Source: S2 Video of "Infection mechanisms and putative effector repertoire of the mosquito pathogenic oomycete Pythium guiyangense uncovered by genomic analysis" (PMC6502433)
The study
The authors study how Pythium guiyangense, a fungus-like oomycete that kills mosquitoes, infects mosquito larvae, and sequence its genome to look for genes involved in virulence.

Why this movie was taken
It is part of the basic description of how larvae and the pathogen come into contact. Live larvae of the mosquito Culex pipiens pallens are filmed in liquid in a dish with P. guiyangense mycelia (the mass of thread-like filaments). The pale fluffy material is presumably the mycelium; nothing is labelled. No fluorescent marker or stain is mentioned; the picture is in ordinary colour. It is a single panel with black bars at the sides; the first frame shows several larvae, the last a closer view of one. The paper's infection assays use early second-instar larvae, but the stage here is not stated, nor is whether the dish holds anything else. No clock or scale bar is visible; frame interval, playback speed and magnification are not given.

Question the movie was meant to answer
How do the larvae behave around the mycelia, and what happens, if anything, where they meet?

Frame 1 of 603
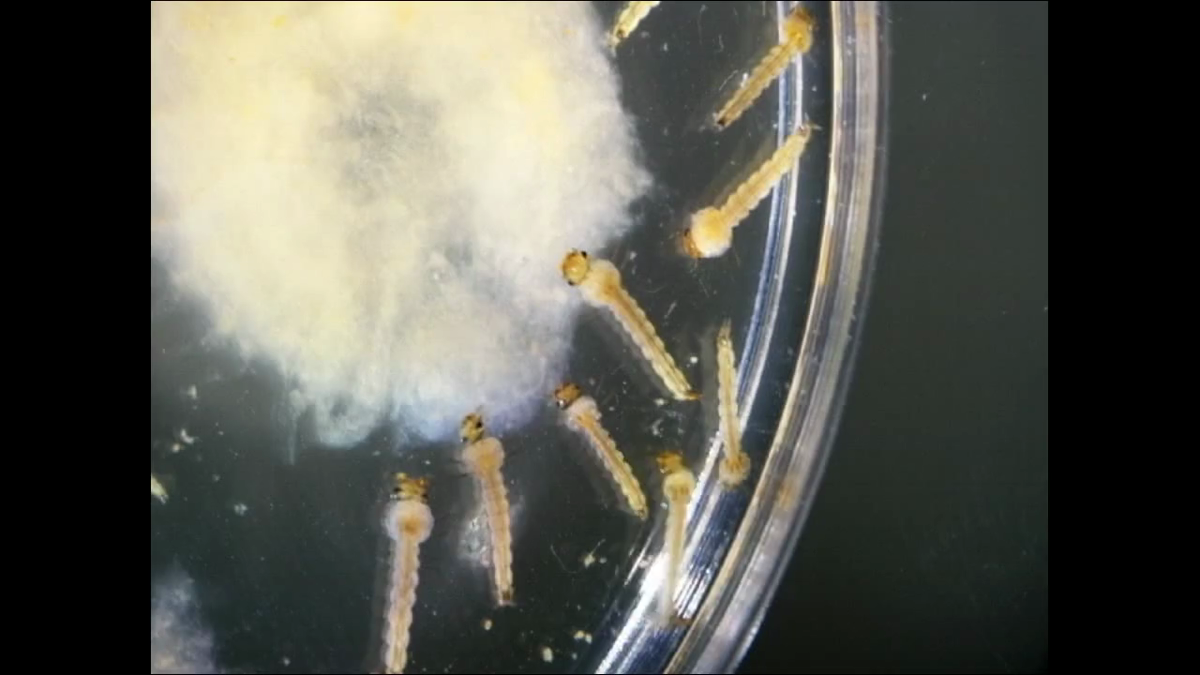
Two organisms share this water: *Culex* larvae, which feed almost constantly, and *Pythium guiyangense*, whose branching hyphae presumably form the pale fluffy mass. Each larva has a hard, dark-eyed head capsule, a swollen thorax and a slender segmented abdomen ending in a breathing siphon. *Culex* larvae generally sweep water toward the mouth with their brushes, and also browse on surfaces and soft organic matter. The oomycete absorbs its food through its hyphae. In another mosquito-killing *Pythium*, spore cysts cluster on the larva's head and siphon, and a related oomycete enters through both cuticle and gut (PMC10971675). A larva that grazes on the mycelium could therefore also carry it into its own gut.

At this moment several larvae are gathered around the colony, and at least four point their heads toward it; three have their heads at or overlapping its loose margin. Others lie near the dish wall, some facing away, so the orientation is not uniform. This could reflect attraction to food, or simply crowding between colony and wall. A single frame cannot show feeding, and the mouthparts are not resolved. The larvae look intact, with no obvious hyphal outgrowth or dark, melanised patches, though early infection would be invisible at this scale.

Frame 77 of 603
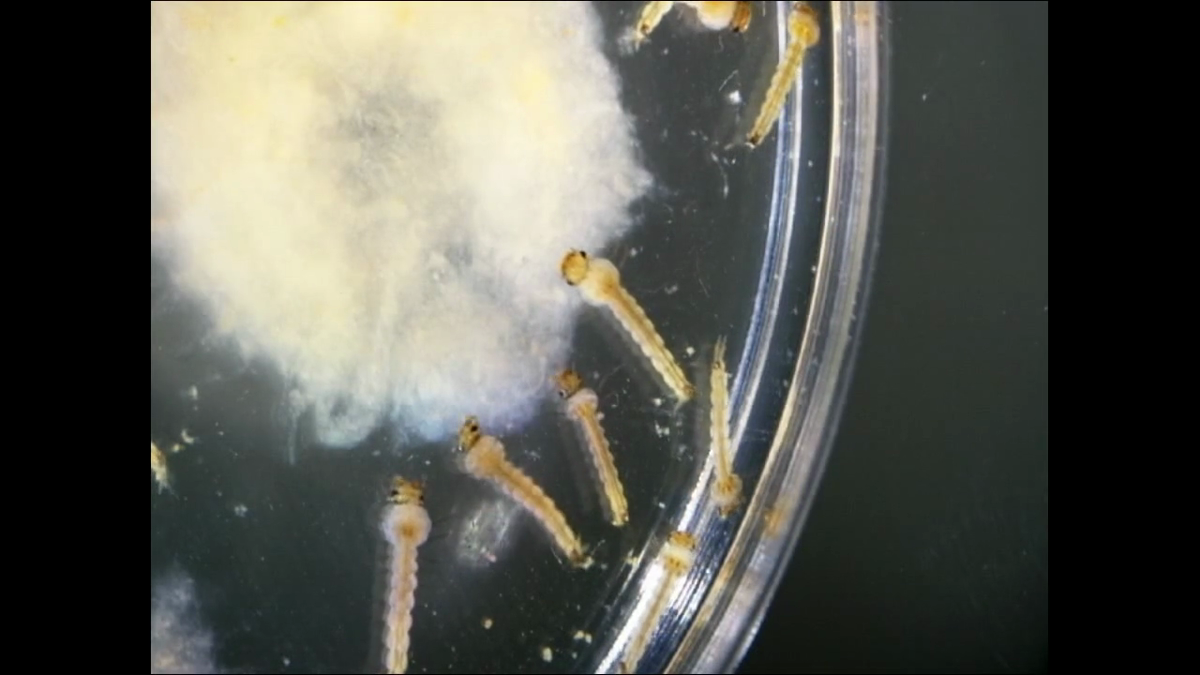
Larvae at the colony edge hold their heads in place although at least one of them is clearly able to move. The larva whose head overlaps the margin most barely shifts, and the next one only pivots its abdomen a little. A third, lower on the margin, whips its abdomen sideways in two fast, blurred flexions, one early and one late, with a partial return between them. Each displaces the head by no more than about a third of its width. That fits browsing, in which *Culex* larvae work a surface with the mouthparts while the rest of the body pivots. Entanglement in loose hyphae would look similar, and feeding strokes are not resolved.

Away from the margin, one larva near the wall jerks backward within the first few frames and then stays put. Another, lying between colony and wall, darts off at mid-interval in a burst of whole-body bending, jolting a neighbour as it passes; what is probably the same animal stops beside the colony at the edge of the view. Nerve and muscle function therefore look intact in the animals that move. The mycelium shows no visible loss or growth, so contact has had no obvious consequence for either partner yet.

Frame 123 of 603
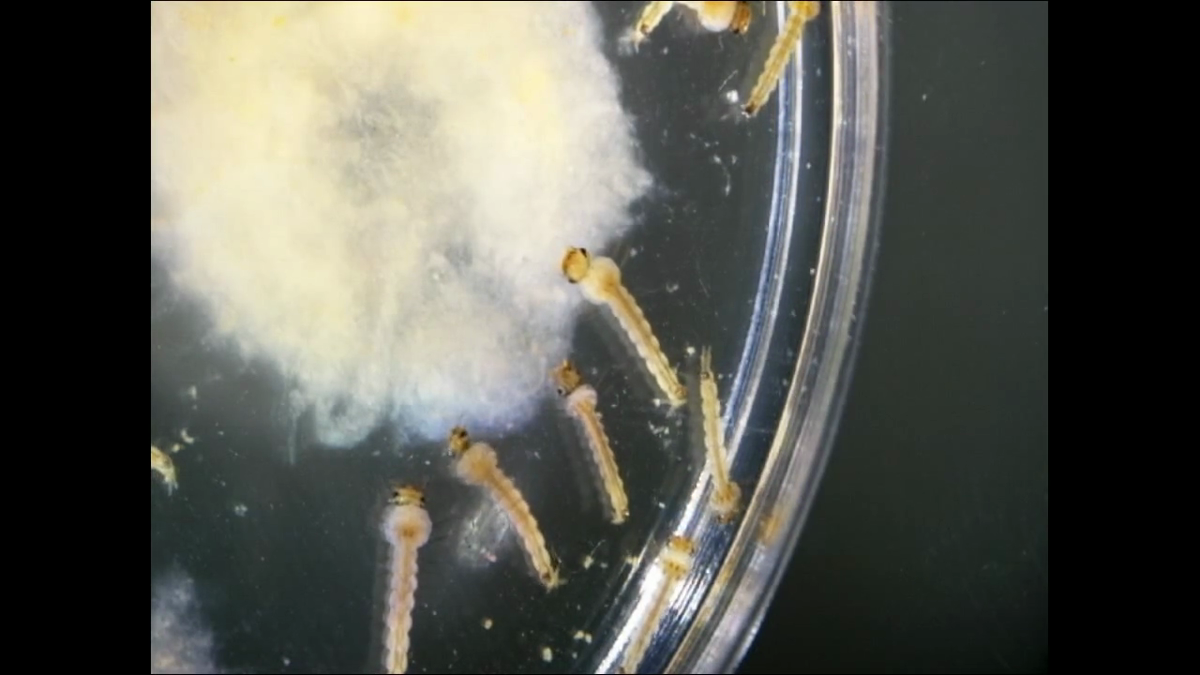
The larvae at the mycelium edge are holding position and making small adjustments, not struggling or fleeing. The two whose heads lie at the right side of the margin keep them almost fixed; one slowly pivots its abdomen a little. The next larva along swings its abdomen sideways early on, briefly curving its body, then straightens and holds the new angle while its head slips gradually along the margin. That slow slip makes firm tethering by hyphae unlikely for this animal, though not for the two still ones.

Beside the wall, another larva glides slowly head-first away without the whole-body thrashing of a swimming burst. In mosquito larvae, beating mouth brushes draw water toward the head and can pull the body forward, so filter-feeding strokes probably drive this glide, though drift is possible. The colony edge is unchanged, so grazing remains a plausible explanation for staying there, but ingestion is not shown.

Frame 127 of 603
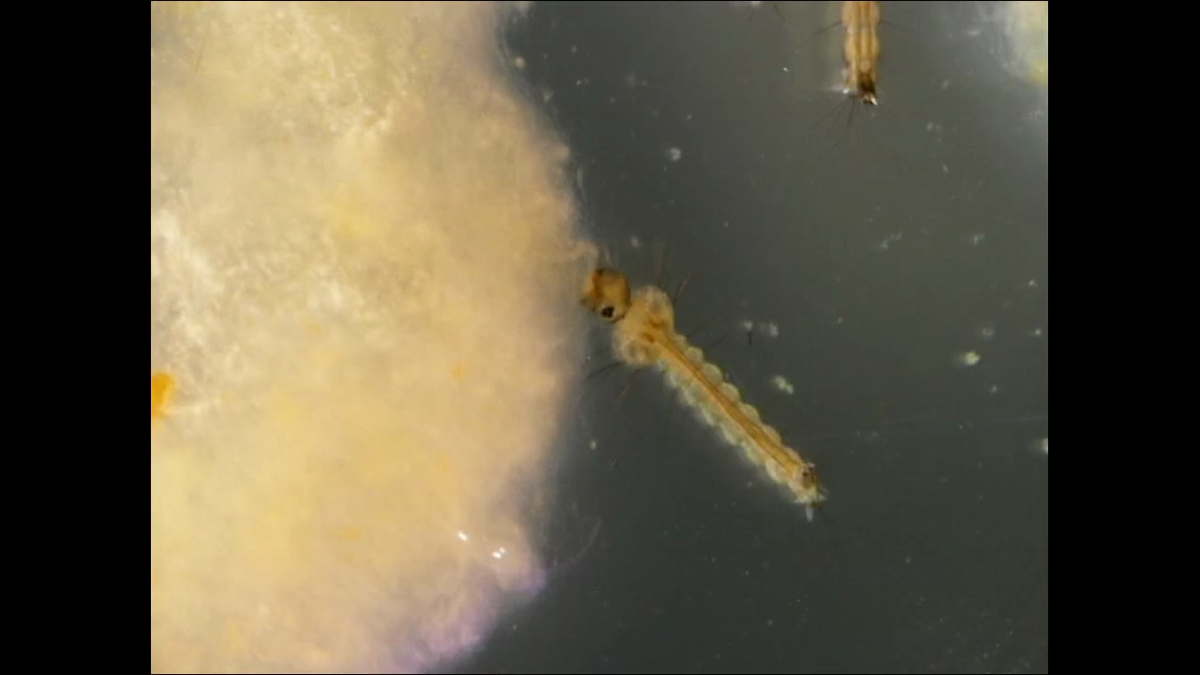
The film cuts here to a closer view, so this larva cannot be matched to an earlier one, and the colony's larger, denser look is not growth. What the new view does show is direct contact, or nearly so: the larva holds the front of its head against the mycelial margin, where a small wispy tuft reaches the head. The rest of its body trails freely in open water. That places the mouth end, rather than the abdomen, at the interface, as expected if the larva is browsing on hyphae. The mouth brushes are still unresolved, and a single view cannot separate feeding from resting or snagging.

The translucent body wall reveals a brown band running from thorax to tail, probably the gut with its contents, perhaps overlaid by the paired air tubes. Its contents cannot be identified as hyphae. The cuticle and long bristles look intact, with no visible outgrowth or melanised spots. A second larva hangs away from this margin, so contact is not universal.

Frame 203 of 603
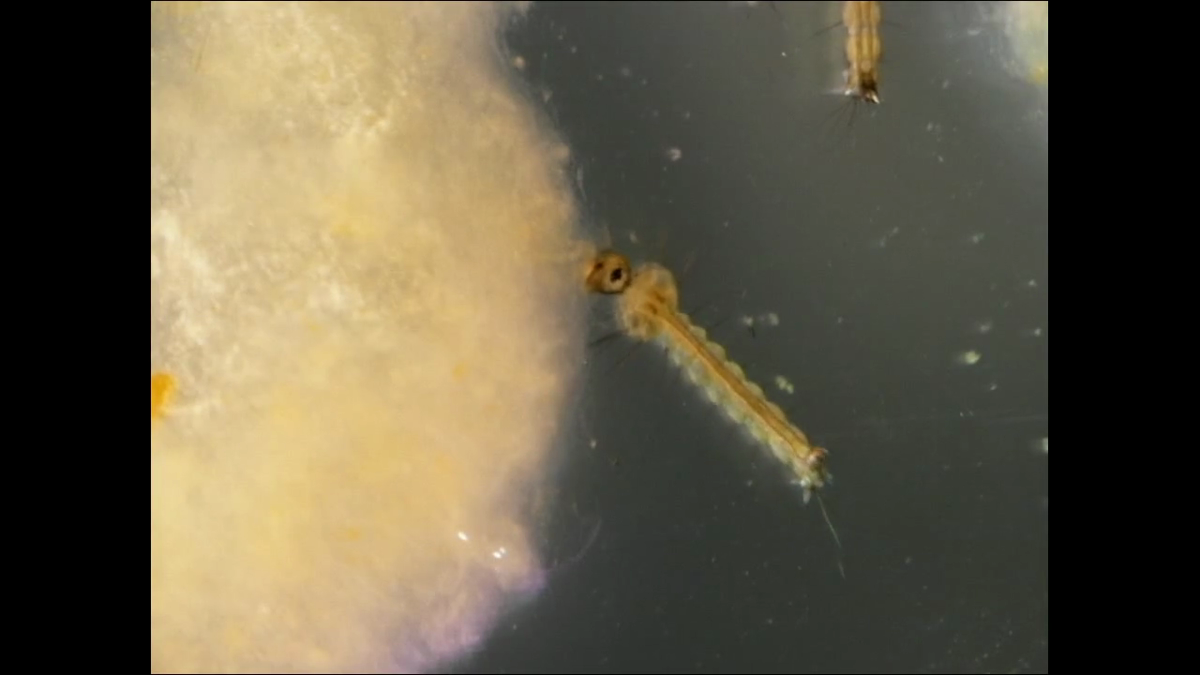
The larva moves along the mycelial edge and turns its head as it goes, so that its mouth end comes to lie just under the wispy tuft. Head and thorax together slide about half a head length along the margin over the first two-thirds of the interval, and the tail follows later. The colony does not move at all, so this is the animal's own displacement or drift and not a camera shift. The head also rolls on the neck: the dark eye, first at its lower rear edge, swings upward, with the clearest shift midway through the interval, then settles partway back as the head takes a more side-on view. *Culex* larvae can rotate the head independently of the thorax, and neck muscles probably drive this turn, bringing the mouth brushes to a new patch of hyphae. That favours browsing over resting, and any snagging must be loose enough to allow both rotation and sliding, but strokes and swallowing remain unresolved.

A fine strand comes into view behind the tail early on, as the tail rolls slightly. It is probably tail-brush hairs, though a faecal thread or a caught filament is possible. The second larva hardly moves, and the colony margin shows no visible loss.

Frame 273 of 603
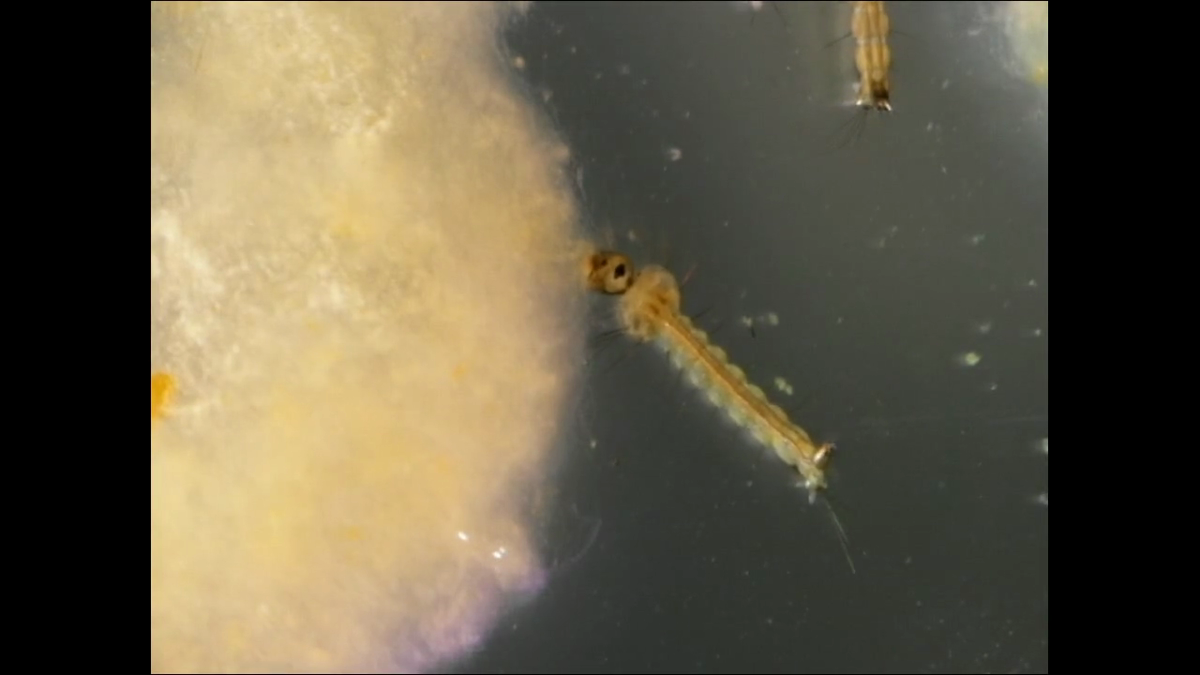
The larva keeps its mouth end on the same patch of mycelium and has stopped sliding: its head stays at the wispy tuft with the eye in its new position, so the earlier move has not become steady scanning along the margin. It is not wholly still. Head and thorax jitter by about a twentieth of a head length while the colony stays motionless. Small feeding movements could cause this, but brush strokes remain unresolved and other slight muscle activity would look the same.

The clearest change is at the other end: the tail rolls gradually, bringing a bright projection with a darker tip into fuller view. This is probably the breathing siphon, its shine perhaps coming from air in the tracheal trunks. *Culex* siphons are long and slender, so its shortness here is probably foreshortening. The pale lobes beside it are likely the anal papillae. The trailing strand now looks like at least two fine lines, which favours tail hairs over a faecal thread or single caught filament.

The second larva shifts both sideways and tail-first by a small amount in mid-interval and then stops, by drift or weak movement. Neither contact damage nor mycelial loss is visible.

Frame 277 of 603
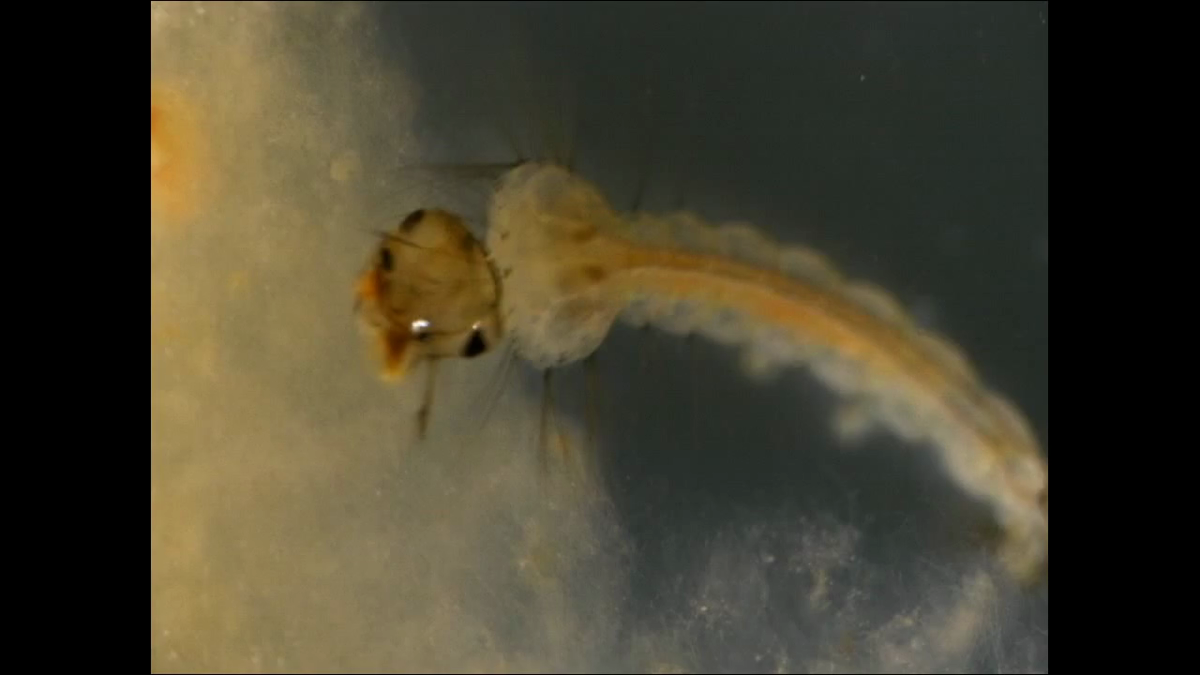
The film cuts to a closer view here, so this larva's larger size and curved posture are not responses by the earlier animal, and it may be a different individual. Its head lies over the edge of the mycelium, and its feeding apparatus can now be made out: the paired orange-brown tufts at the front of the head are probably the mouth brushes, and the slender rod beside the head is probably an antenna. *Culex* larvae beat these brushes to draw particles toward the mouth, so this posture puts them where they could rake or loosen hyphae. That supports browsing as the route of contact, but the larva does not visibly move after the cut, so no stroke or swallowing is shown.

An orange-brown band, probably the filled gut, runs through the abdomen; its contents could be hyphae or earlier food. The small fuzzy bumps along the abdomen are too blurred to tell adhering material from body-wall lobes or hair tufts, so they are not evidence of infection.

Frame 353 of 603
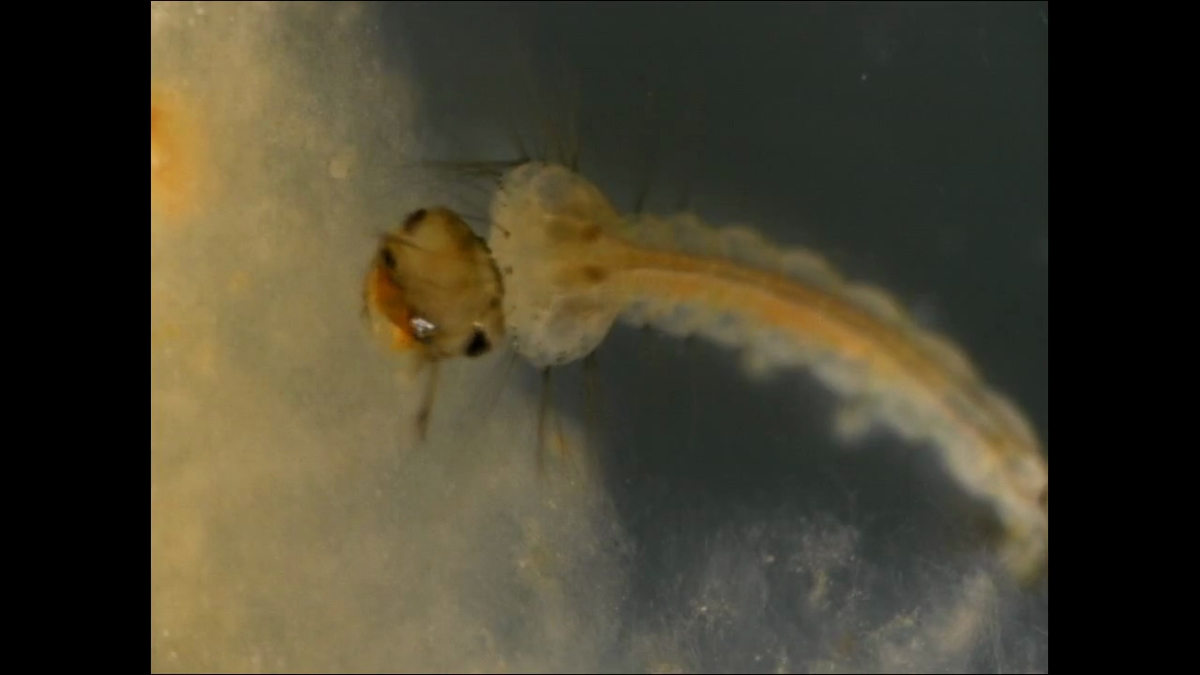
The larva works its brushes and rocks its whole front end to and fro over the mycelium. The front tufts, splayed at the start, fold in, splay again and fold once more within about a dozen frames, then stay mostly folded with small changes in their fringe. That open-close-open-close sequence strengthens their identification as mouth brushes and fits feeding strokes, in which the brushes fold inward to sweep material toward the mouth. The later folded posture is harder to read, because in other mosquito larvae the brushes also lie folded against the head at rest (PMC9661258).

Head and thorax move as one along the body axis, about a seventh of a head length each way, in an apparent cycle of about nine frames repeated some seven times; a faster rhythm could be missed between frames. The movement fades along the abdomen, so the animal drives it and the camera does not. The mycelium a third of a head length in front of the mouth shifts by less than a tenth of that, so the larva is not visibly hauling on the mat. One overhead view cannot say whether mouth and hyphae truly touch. No strand enters the mouth, and neither the gut band nor the mycelial edge visibly changes, so ingestion remains unproven.

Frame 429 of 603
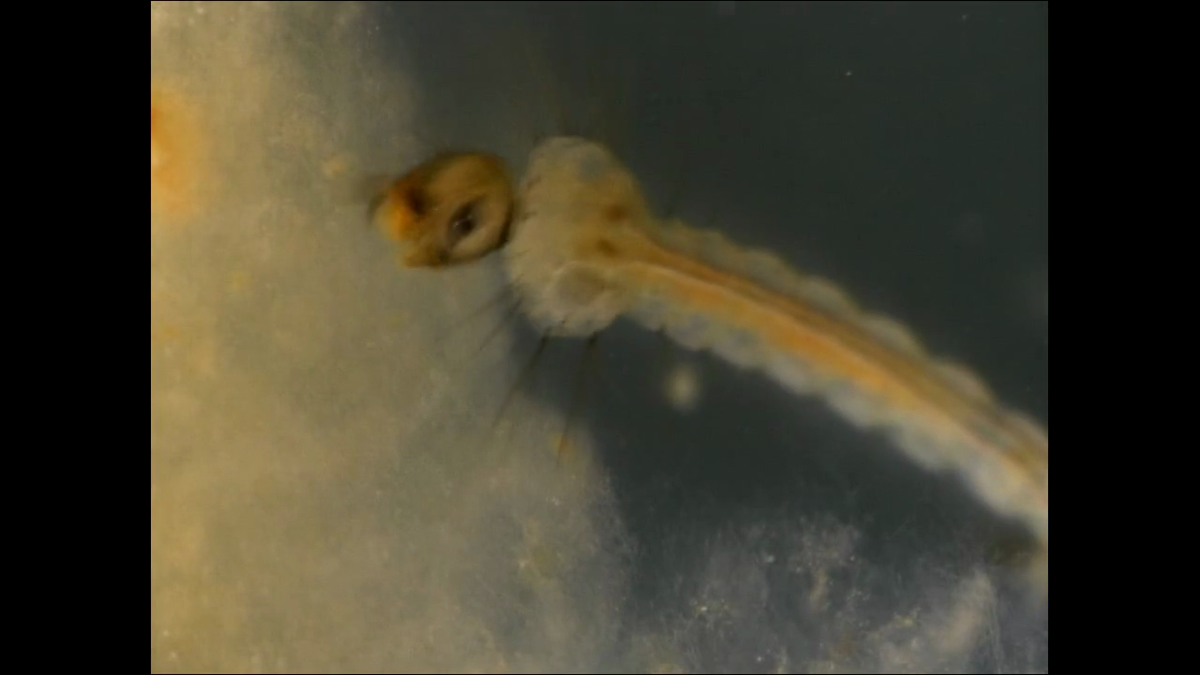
The larva breaks off its rocking, recoils, rolls its head, and then returns to the mycelium at a new place. The thorax jerks backward by about half a head length and sideways along the margin by nearly as much. The head is drawn back with it while the tufts still reach forward over the hyphae. During this blurred movement both eyes, first seen at the sides of the head, give way to one eye facing us. The head has turned roughly a quarter-turn about its long axis, while the paired dark thoracic spots stay in view, so the thorax barely rolls with it. Neck muscles probably drive the roll and trunk muscles the recoil. The larva then moves forward again, recovering much of the lost distance but keeping its sideways shift, and the front tufts change outline repeatedly. It may have been a response to touch or simply a change of feeding place; nothing visible shows a trigger.

Later the abdomen straightens abruptly, probably by muscle action. This control of neck and body argues against paralysis or firm entanglement. At least one fuzzy "bump" noted earlier stays in place as the body moves off it, and shifts only when the straightening abdomen sweeps past. It is therefore a loose particle, not a body lobe or pathogen outgrowth. The mycelial edge shows no visible loss.

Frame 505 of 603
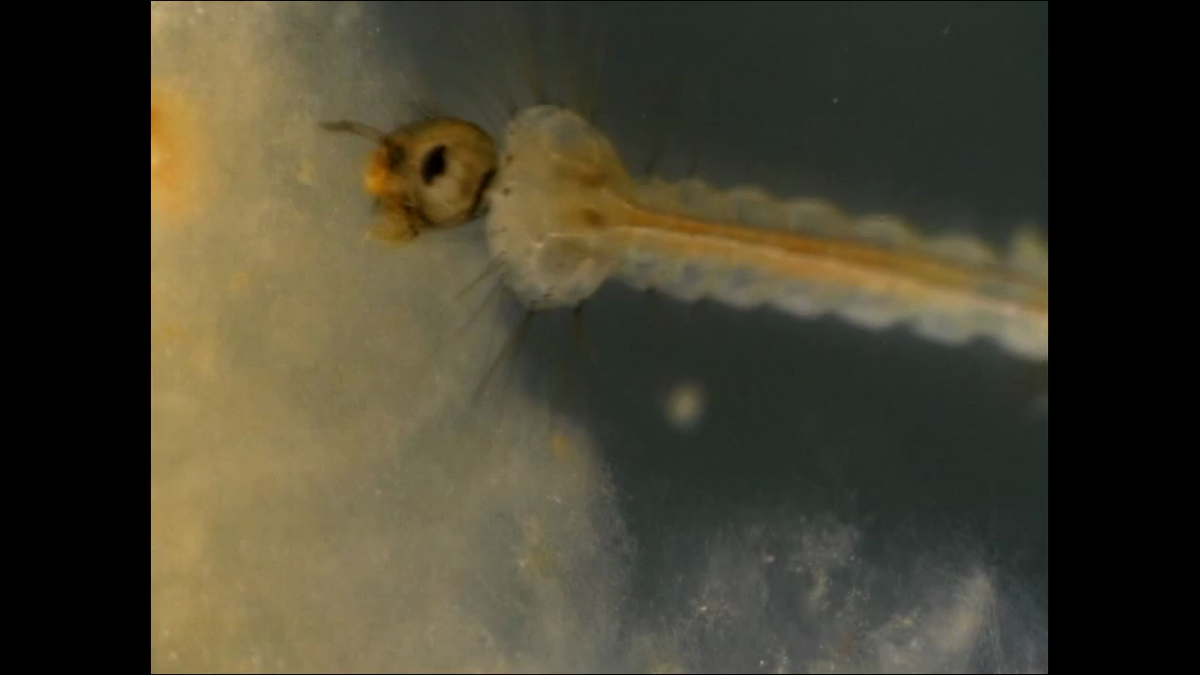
The larva keeps its mouth end over the mycelium while it swings the rest of its body to a new angle. The abdomen, already nearly straight, pivots about the front of the animal, fastest in the middle of the interval, and then settles. Loose particles nearby hardly move, so bulk water flow is unlikely to have carried it; segmental muscles probably drove the swing, a change of posture without retreat. The thorax also creeps about a quarter of a head length further along the margin, and irregular fore-and-aft rocking continues.

Meanwhile the head makes small nods and turns on the neck, with one eye still facing us. The front tufts spread forward and then look compact more than once, with a slender antenna at times projecting over the hyphae. This repeated brush movement fits feeding better than resting with folded brushes, though head tilt contributes and no regular stroke is resolved. No hypha is seen entering the mouth, the gut band does not visibly change, and the mycelial edge looks intact, so ingestion remains an inference.

